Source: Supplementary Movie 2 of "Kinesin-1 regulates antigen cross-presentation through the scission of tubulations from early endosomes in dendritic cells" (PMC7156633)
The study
The authors ask what the microtubule motor kinesin-1 does in mouse dendritic cells, which take up outside antigen into endosomes and present it to T cells. They use conditional knockout mice (Kif5b fl/-; Vav1-Cre) that lack Kif5b, a kinesin-1 heavy chain, in all blood cell lineages, and grow dendritic cells from their bone marrow.

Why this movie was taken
It shows the Kif5b-deficient cells; a separate movie shows wild-type cells. Live cells on glass coverslips took up green fluorescent wheat germ agglutinin (WGA-488) for 5 min, followed by a 5 min chase, so that green mainly marks early endosomes. No other structure is labelled. Single panel, a close-up, spinning disk microscopy with a 63x objective at 37 °C. The printed clock (min:s) runs from 00:00 to 04:57; the frame count suggests about 0.6 s between distinct images. No scale bar is visible in the first and last frames.

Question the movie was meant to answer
How do the WGA-labelled compartments behave over about 5 min in dendritic cells without Kif5b, in position, shape, size and contact with one another?

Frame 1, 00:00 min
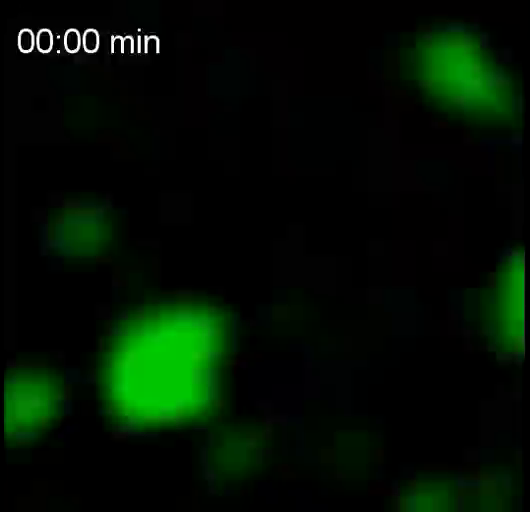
These dendritic cells have just swallowed part of their own surface. WGA binds sialic acid and N-acetylglucosamine on plasma-membrane glycoproteins, so after a 5 min uptake and 5 min chase the lectin sits mainly in early endosomes. In other cells, these endosomes are sorting stations: they fuse with each other, gather cargo into tubules, and split off carriers for recycling, while the rest matures toward degradation. Dynein pulls them toward microtubule minus ends and kinesins toward plus ends, and opposing pulls can stretch the membrane and help it divide. Here one plus-end motor subunit, Kif5b, is missing, although dynein and other kinesins should remain. The test is whether endosomes still travel, tubulate and divide.

At the start, WGA is unevenly shared out. One large endosome carries far more lectin than the others and bulges at one corner, which could be a budding domain, a second endosome pressed against it, or several packed below the resolution limit; its saturated signal may exaggerate its size. Smaller, dimmer endosomes lie around it, mostly separate, and probably hold less cargo or sit out of focus. A distant one tapers to one side, possibly under motor pull. Microtubules are unlabelled, and a single frame cannot show motion, fusion or fission.

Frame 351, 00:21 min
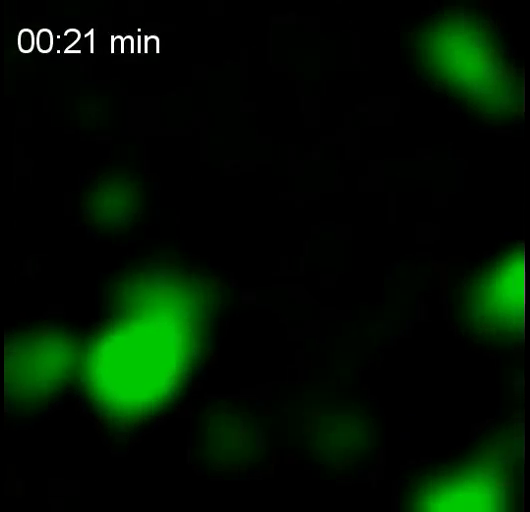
The endosomes keep their membranes mobile without Kif5b, but over these 21 s they mostly jostle and change shape, with little net travel. The large endosome first stretches into an oval, within about 7 s. Its corner bulge then becomes a broader, dimmer lobe that stays attached, so nothing has visibly divided. The lobe could be a domain being drawn out, by remaining motors or actin, or a second endosome sliding over the first; tilting out of focus could also dim it.

A neighbouring endosome elongates toward the large one and comes into apparent contact by about 10 s. Each keeps its own WGA brightness, which fits tethering or simple crowding better than full fusion. A faint strand between the small dim endosome and the large one, clearest at 3 s, is gone by 7 s, possibly a short-lived tubule. The distant endosome's tapered end narrows and thickens again without visibly detaching, as if pulled but not severed. Whether this is abnormal needs the wild-type movie.

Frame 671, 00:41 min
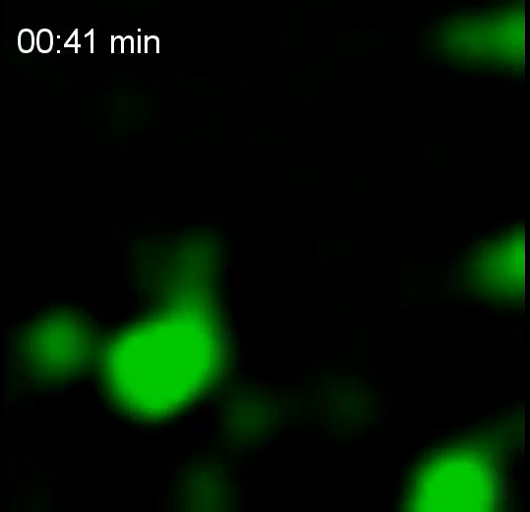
The large endosome is now drawing its lobe out into a tubule-like extension, so membrane can still be pulled from endosomes without Kif5b. The broad lobe dims and lengthens while the brighter body becomes more compact. By 35 to 38 s the extension's far end splays into two faint arms, and one is clearer at 41 s. It stays attached at its base, so pulling has not led to visible fission. Dynein, other kinesins or actin could supply the force. Another large endosome likewise keeps a tail as its body shifts.

The small dim endosome beyond the lobe moves up to it within about a second, touches it at 24 s and shrinks into it, leaving no separate spot by 26 s. Because it reached contact before it vanished, it probably merged with the lobe or slid over or under it; focus loss alone is less likely. The elongated neighbour rounds up beside the large endosome but stays much dimmer, further evidence against full fusion. Another dim endosome approaches the large one's opposite side, with a faint apparent link by 38 s, perhaps tethering.

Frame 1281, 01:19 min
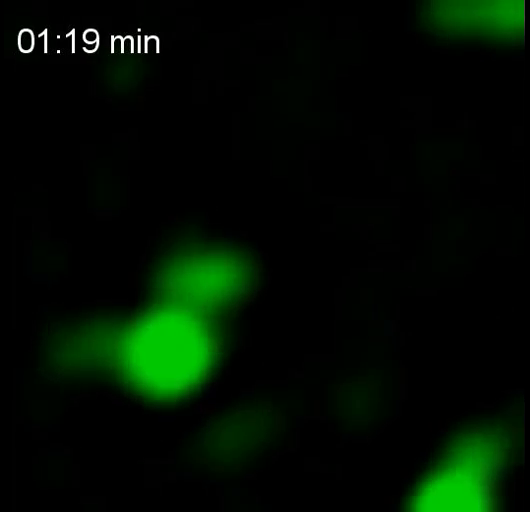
The large endosome keeps pulling membrane into its extension but still does not let it go. By 54 s the single tubule has reorganised into a fork with a brighter side arm, while the body has become smaller and rounder. The arms shorten by 66 s, reappear at 73 s, and by 79 s form one bright lobe joined by a dimmer junction. Membrane and WGA have probably shifted from body to lobe, though focus may contribute. Repeated forking and collapse suggests force from remaining motors or actin that is not sustained, or that scission is failing.

The dimmer neighbour presses against the body at 47 s, then stretches into a fading arm that stays in apparent contact, so membrane continuity is now harder to exclude.

Below, two dim endosomes converge and become one elongated structure by 54 s, plausibly by fusion; the apparent link to the large endosome does not last. Another large endosome loses its tail around 54 s and has a broad extension again by 79 s.

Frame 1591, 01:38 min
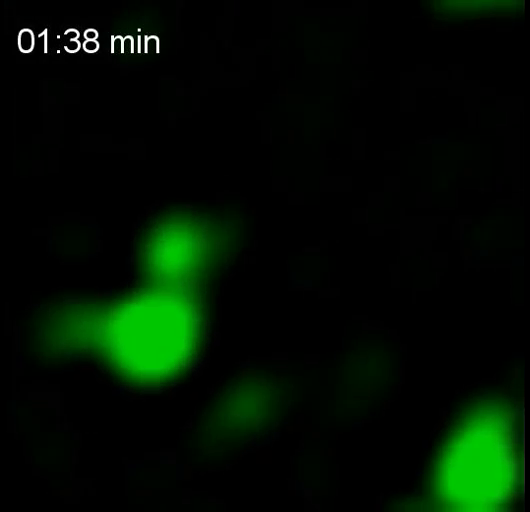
The large endosome now gathers its pulled-out membrane into a compact bud, yet the bud has not visibly come off. From 79 to 88 s the lobe is drawn into a straighter tubule pointing away from the body, as expected if motors or actin pull on its tip. By 92 s its WGA is concentrated nearer the body, and within the next 3 s a bright round bead appears off to one side, leaving a dim arm along the old direction. The arm then fades as the bead moves slightly outward on a dimmer neck. Lost tension could let the tubule recoil and bead up, but a separate endosome sliding along the body would look similar.

The dim neighbour's arm stays in contact and much dimmer throughout, so free mixing of contents remains unlikely. The other large endosome draws its extension into a teardrop, also without dividing. Several endosomes shift in roughly the same direction, so some of this movement probably reflects cell or stage drift, not transport.

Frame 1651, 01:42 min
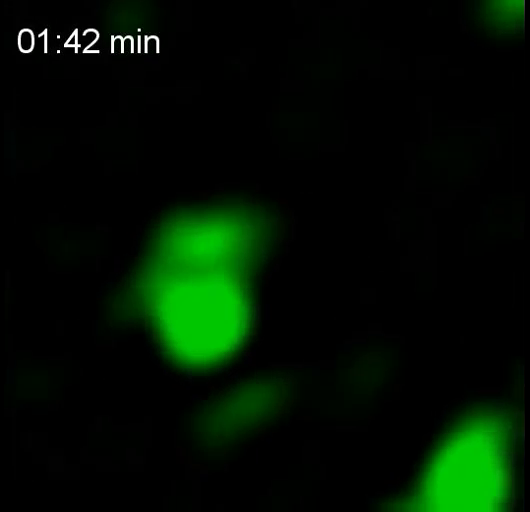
The large endosome now moves as a unit, showing that some directed force still reaches it without Kif5b. Over about 4 s the body and its bud shift steadily together, roughly half a body width, toward the side where the fork's arm reappears. The dim elongated endosome below stays in place and the other large endosome shifts the opposite way, so shared drift cannot explain this movement. Dynein, another kinesin or actin could be pulling; the short run cannot tell them apart.

The bud still does not come off. Within the first second its bead spreads into a crossbar with two arms, then gathers into a broad cap close to the body, the gap between them filling with WGA signal. This rapid reshaping fits connected, flexible membrane, though overlapping endosomes remain possible.

The dim neighbour's arm shortens, swings toward the body–bud junction and fades as the complex moves away. It may be towed, retracting, merging or leaving focus; without a clear transfer of signal, fusion is unproven.

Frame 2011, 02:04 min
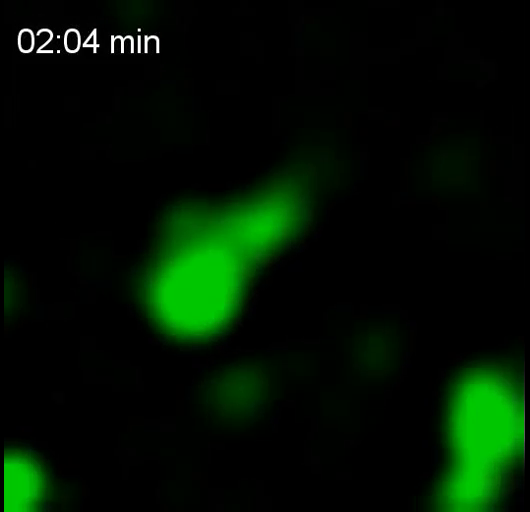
The large endosome is again pulling membrane out of its bud, now along one main axis. By 01:45 the cap has resolved into a dim domain and a WGA-richer one; over the next 16 s the dim domain fades further while the richer one stretches into a tubule. The body shifts little overall until 02:01, then moves toward the tubule within about 3 s. The dim endosome below stays put, so this looks like towing by a remaining motor or actin rather than drift.

A faint tip grows straight out of the bud at 01:45 and beads about a second later. Its neck then thins, with WGA signal down to roughly half the bead's near 01:52, but it never breaks, and the neck fills again as the tubule extends along the same line. A bead drawn from the bud and held by a thin tubule explains this better than a separate carrier that happened to touch, and there is still no fission.

The other large endosome also moves abruptly after 02:01, with a broad lobe trailing behind, still joined. The dim endosome below rounds up by 01:49, perhaps as tension relaxes.

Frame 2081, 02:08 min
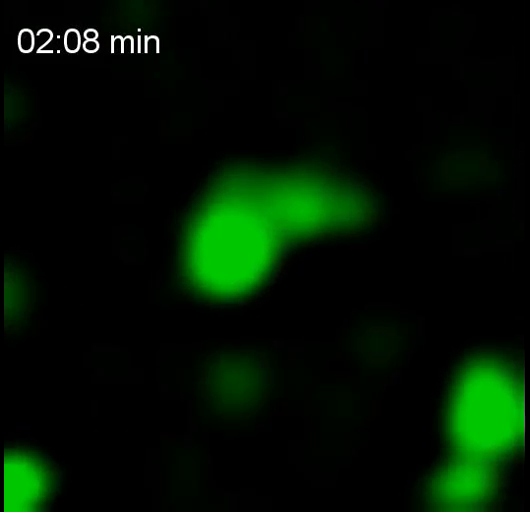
The large endosome is being towed again, and the pull on its tubule has changed direction. Over about 4 s the body travels roughly half its own width toward the tubule side, fairly steadily after a larger first step, while the dim endosome below barely moves. The tubule swings away from its old axis: a faint arm still marks that line at 02:05 but fades by about 02:07, as the tip advances along a new course. A remaining motor team switching to a crossing microtubule could explain this, as could actin or a tip released under tension. WGA stays concentrated in a mid-tubule domain, with a dimmer tip beyond and the dim lobe carried along, so there is still no visible fission.

The other large endosome comes closer to dividing. Its body rounds up and the neck to its trailing lobe narrows markedly by 02:07, yet dim WGA signal still bridges them. Blur cannot distinguish a thin connection from two touching compartments.

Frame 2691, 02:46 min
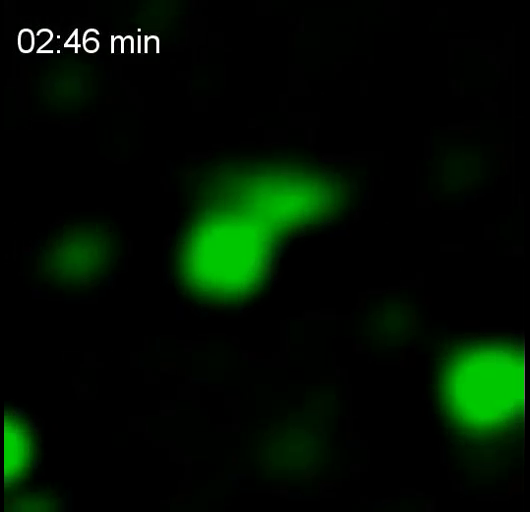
The large endosome stops travelling and falls back into cycles of drawing out and pulling in membrane. Its tubule shortens into a bead by 02:21, swings round, extends again with a dim tip at 02:33, and gathers into a compact bud on a narrower neck by 02:40. From 02:45 the tip shoots out by about a third of the body's width in under 2 s while the rear of the body barely moves, as expected if a motor or actin pulls near the tip. Before that the body only wobbles. Every bud stays joined.

The other large endosome comes nearest to dividing. The neck to its lobe thickens after 02:07, then thins steadily from 02:10, and at 02:13 the WGA signal across it drops to about a tenth of the lobe's for a single image. Within half a second it is bridged again; the lobe is a short, broadly joined tail by 02:21 and has almost gone by 02:27 as the body rounds up. Either the connection held as a tubule too thin to see, or the lobe parted and at once touched again. Reabsorption probably followed, though the last part could have left focus.

A dim endosome travels about its own width toward the large one by 02:27, then nearly stalls without contact. Another large endosome meanwhile retreats the opposite way, so some transport persists without Kif5b. The dim endosome below edges toward the large one until 02:25, then moves away by about its own width within 2 s and overlaps a still fainter spot that was already there.

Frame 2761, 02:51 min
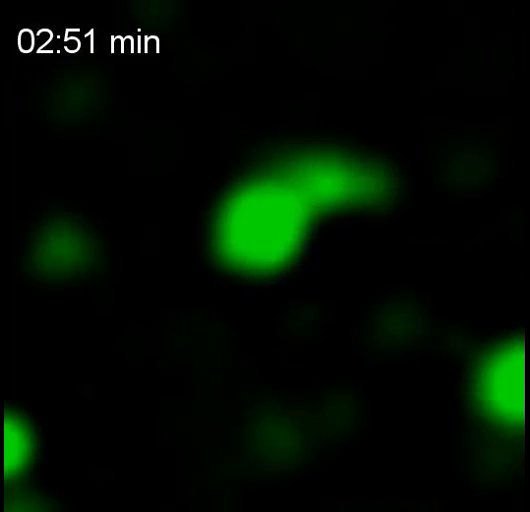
The large endosome breaks out of its stalemate and travels again, with its tubule stretched ahead of it. The dim tip gains only slightly on the body at the start; after that the two advance almost together, fastest between 02:46 and 02:48, and cover close to half the body's width by 02:50. By 02:51 both have begun to slip back. This fits a body towed by an already extended tubule, with a remaining motor or actin pulling near the tip and then losing its hold. The dim endosome behind shifts slightly the opposite way, so this is not shared drift.

The tubule bends into an arc, still with a WGA-rich domain between the body and a dimmer tip. The bud's other arm shrinks as the body closes on it, probably by being reabsorbed or overlapped. Nothing visibly comes off.

Below, a very dim elongated endosome resolves into two faint spots by 02:51. Since a dim endosome came to overlap a fainter one there about 25 s earlier, these are more likely neighbours separating than fission. Another large endosome also moves farther away from 02:49.

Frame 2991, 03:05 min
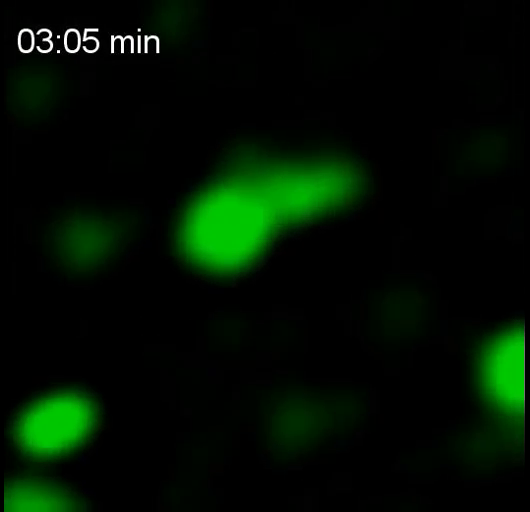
A brief, abrupt pull now acts on a different endosome. A WGA-rich endosome that barely moved until 03:02, and was partly outside the field, shifts by roughly its own width toward the dim neighbour within the next 3 s, becoming an oval stretched along its path. The other endosomes hardly move then, so dynein, another kinesin or actin is probably pulling it, still possible without Kif5b.

The large endosome loses much of its last advance. Between 02:51 and 02:57 its body slides back by about a third of its width while the tubule tip retreats farther, shortening the tubule; release at the tip or an opposing pull could do this. The body then holds nearly still while the tubule extends again, straighter, and a dim lobe appears at its base. Nothing visibly comes off.

The dim endosome beside it jumps closer by 02:53, then slips partly back with a taper facing the large one, but without contact. The two faint spots below blend into one elongated signal again at 02:53, as overlapping neighbours would.

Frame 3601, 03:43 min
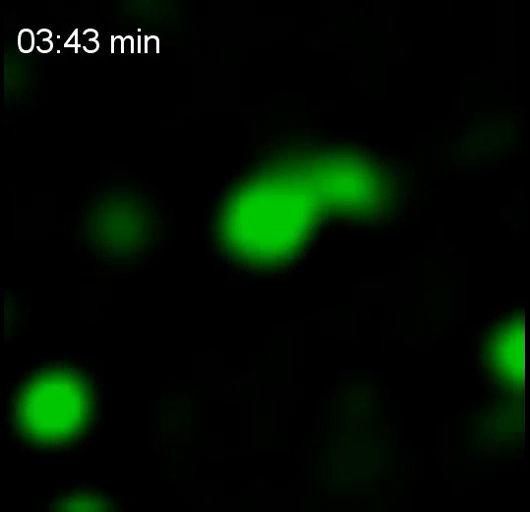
Force on these endosomes keeps reversing, so pulling gives little lasting displacement and no visible division. The large endosome first shortens its tubule. By 03:24 its body has advanced about half its width into the bud, leaving one compact, WGA-rich shape. By 03:30 the body has slipped back and the bud stands out again. Both then advance together to 03:43, the tubule arching and still joined. Opposing motors, or actin, could produce this cycle.

The dim neighbour makes a short visit. From 03:31 it loses its taper and runs about its own width to the large endosome, touches it at 03:34 to 03:36, then lets go within about half a second and backs off. It leaves with the brightness it came with, so this was contact or a brief tether, not fusion.

The oval endosome slides back about a third of its length by 03:11, advances by 03:13, then gradually rounds up as if tension relaxes. From 03:18 to 03:30 it shifts forward and back with the large endosome, while those on the far side barely move, perhaps because they share a flexing patch of cytoskeleton. The faint pair below separates and blends again, which still fits neighbours or focus better than fission.

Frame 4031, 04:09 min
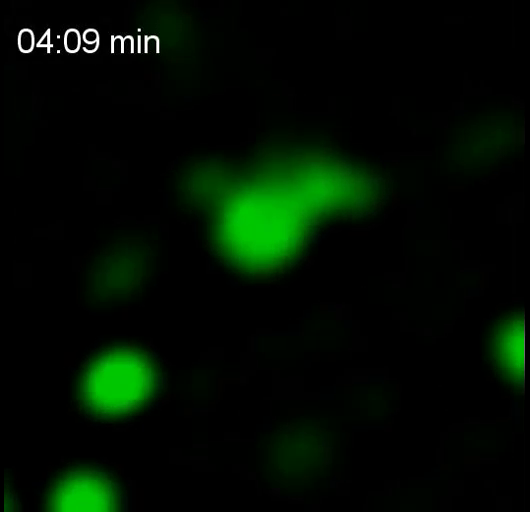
The dim neighbour now docks onto the large endosome, so endosomes still reach contact without Kif5b. It starts toward it at 03:49, touches within about a second and by 03:52 sits as a dim lobe against the body, on the side opposite the tubule. Its path is continuous, so the lobe is the neighbour rather than a new bud. The lobe flattens, tapers and becomes a knob by 04:09, keeping roughly the brightness it arrived with and staying much dimmer than the body. Tethering fits better than full fusion.

The tubule pulls in to a compact bud by 03:52, then re-extends by 04:05. Around 04:06 its tip meets a faint elongated compartment ahead of it and a strand joins the two for about 2 s; by 04:09 the gap is open again. That compartment is no brighter afterwards, so nothing shows that a carrier was handed over.

Another dim endosome travels more than its own width toward the complex by 03:56, then stalls short of contact. The WGA-rich endosome barely moves until 04:05, then jumps almost its own width toward it within 4 s. Such brief runs suggest a remaining motor engaging intermittently.

The faint pair below stays apart from 04:00, as two neighbours that overlap only at times would.

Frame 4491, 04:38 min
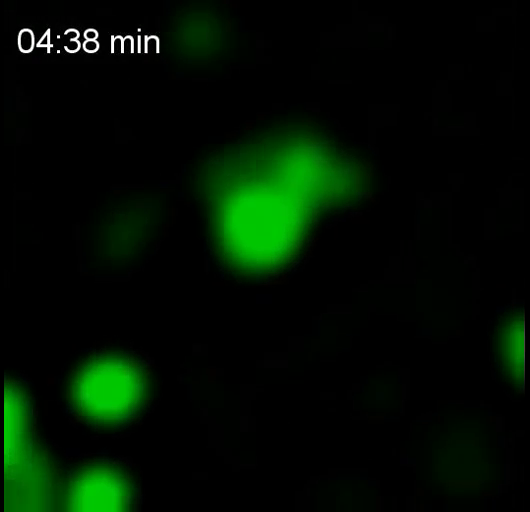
Kif5b-deficient endosomes still make long runs: the dim endosome below the large one travels away by roughly two and a half times its width between 04:10 and 04:24. It first overlaps its fainter partner, which keeps its place and is left behind, so they were neighbours and not the products of fission. From 04:20 the runner meets another faint compartment that was already ahead of it, and a single broad dim endosome remains, by fusion or overlap. The nearly stationary large endosome rules out drift; dynein or another kinesin is the likeliest source.

The large endosome again comes close to shedding a carrier. Its tubule tip beads beyond a narrower stretch at 04:14 to 04:19, then shortens by 04:28, probably reabsorbed. On the opposite side, the docked lobe spreads, tapers and broadens again, blending at its edge with the bud. It stays about as dim as when it docked, so tethering remains the simpler reading, though restricted membrane continuity is possible.

The approaching dim endosome reaches apparent contact with the complex near 04:16 and again near 04:27, each time for a second or two, then backs off. The WGA-rich endosome slides back about half its width by 04:28, then regains most of it. Another WGA-rich compartment enters beside it, with a dimmer extension or neighbour.

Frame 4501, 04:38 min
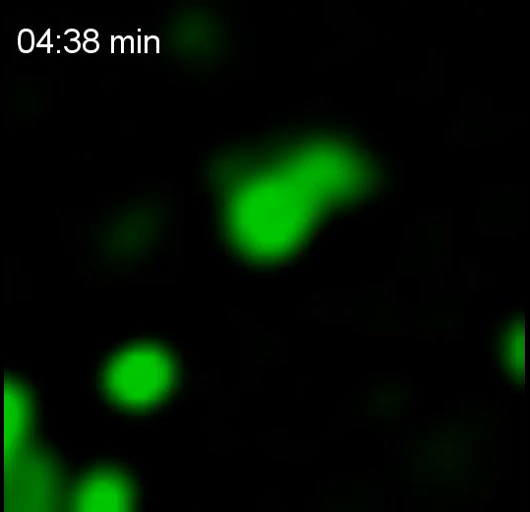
The WGA-rich endosome makes another abrupt step toward the large endosome, covering a little under half its own width within one printed second. It becomes slightly oval along its path, as expected if a motor or actin pulls on one side. The dim endosome between them and the one on the far side barely move, so stage drift cannot explain the step. It continues the advance begun after 04:33, and a brief engagement by dynein or a remaining kinesin is likely. Given its earlier reversals, this single step does not establish a sustained run.

The large endosome shifts the same way by less than a fifth of its width. Its bud's WGA-rich domain moves outward into the dimmer tip, leaving one thick, broadly joined lobe, while the dim lobe opposite shrinks and fades. Membrane may be flowing into the bud, although focus could contribute. The two endosomes may share a moving patch of cytoskeleton, but they remain apart, and nothing has visibly divided.

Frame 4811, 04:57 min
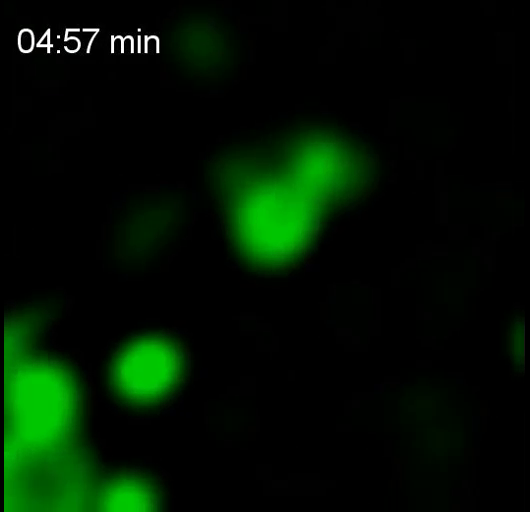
The large endosome ends the movie as it has spent most of it, pulling on membrane it does not release. Its body barely moves while the bud bends into a short arc with a dim tip by 04:45. By 04:48 WGA has gathered into a bead on a narrower neck; the neck thickens at 04:51 and narrows again by 04:57, still bridged. The dim lobe opposite stays attached and dimmer than the body. The smaller WGA-rich endosome stalls, advancing only slightly and still short of contact.

The WGA-rich compartment that entered earlier moves abruptly between 04:42 and 04:45, by roughly half its width, then slows. Neighbours shift less in a similar direction, so some cell movement or drift may contribute. The dimmer structure beside it has a darker centre from 04:48, suggesting a separate, larger vesicle with WGA on its rim, possibly a macropinosome, or several clustered endosomes. Force and contact clearly persist without Kif5b; whether productive fission is impaired needs the wild-type comparison.

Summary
After the pulse and chase, WGA on internalised surface glycoproteins mainly marks early endosomes, which normally sort cargo by fusing, drawing out tubules and dividing. Without Kif5b, the force-generating part of this system still works. The large endosome stretches by 00:07, forms a forked extension by 00:38–00:54, and gathers it into a bead by 01:38. It then alternates between short tows (01:38–01:42, 02:01–02:08, 02:46–02:50) and stalls or slips back (02:51–02:57, 03:24–03:30). Its net advance is about two body widths, made mostly between 01:34 and 02:10. Tubules are repeatedly drawn out, bent, beaded and pulled in, yet none visibly comes off for good; at 04:57 a bud is still joined. A second large endosome comes nearest: the neck to its lobe all but disappears at 02:13, is bridged again half a second later, and the lobe is probably reabsorbed by 02:27. Smaller endosomes make brief runs, one about two and a half widths long by 04:24. No motor is labelled. In the companion movies of wild-type cells, endosomes hardly move or extend after nocodazole, while after latrunculin B smaller ones still move and change shape, so microtubule motors such as dynein or other kinesins are the likelier source of force, with one field per condition.

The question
Largely answered for these cells. Kif5b-deficient endosomes shift position in short, reversible bouts and change shape continually. The large endosome remains a body with one or more extensions (01:38, 02:46, 03:43, 04:57). Its body looks smaller after the start, probably because membrane moved into the bud, though saturation, focus or bleaching may contribute. Contacts are frequent. Some last (00:10 to about 01:40; 03:50 onward); others end within a second or two (03:34–03:36, 04:06, 04:16, 04:27), usually without brightness evening out. A small endosome probably merges with the lobe at 00:24–00:26, and two dim endosomes plausibly fuse by 00:54. No fission is convincing: the faint pair that parts at 02:51 and 04:00 had been separate before 02:25, so it is two neighbours. In the wild-type close-up, by contrast, a bright endosome draws into two lobes that part at about 00:38–00:41, 01:21–01:23 and 02:23–02:26, the last pair staying apart for more than 10 s. Tension from motors is thought to help endosomal membranes divide (PMC4021352), so losing one motor could leave tubulation without productive division. One field of each genotype suggests this but cannot prove it, and some wild-type partings could be docked neighbours letting go.

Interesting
1. The tubule tip shoots out at 02:45–02:46, about a third of a body width, while the rear of the body barely moves; tip and body then travel together until 02:50. A motor bound near the tip could tow the whole endosome. Fairly sure of the order, unsure of the motor, and it is one event. Label microtubules and dynein, then compare dynein inhibition with actin inhibition.

2. WGA gathers into beads within the extension (01:38, 01:46, 04:48), sometimes with a dimmer tip beyond. This could be membrane recoiling as tension drops, or a domain retaining glycoproteins; an overlapping endosome is possible. Fairly sure of the pattern, unsure of the cause. Super-resolution imaging with a second cargo and a retromer or WASH marker would help; photobleaching the bead would test continuity.

3. A dim neighbour touches the large endosome at 03:34–03:36, lets go, returns to dock at 03:50, and stays attached for the rest of the movie, while remaining about as dim as when it came. This may be tethering or restricted, partial fusion, but could be crowding in projection. Sure of the approach, low to moderate confidence in the cause. Load endosomes with two differently labelled fluid cargoes and image in 3D for content mixing, with EEA1 marking tethers.

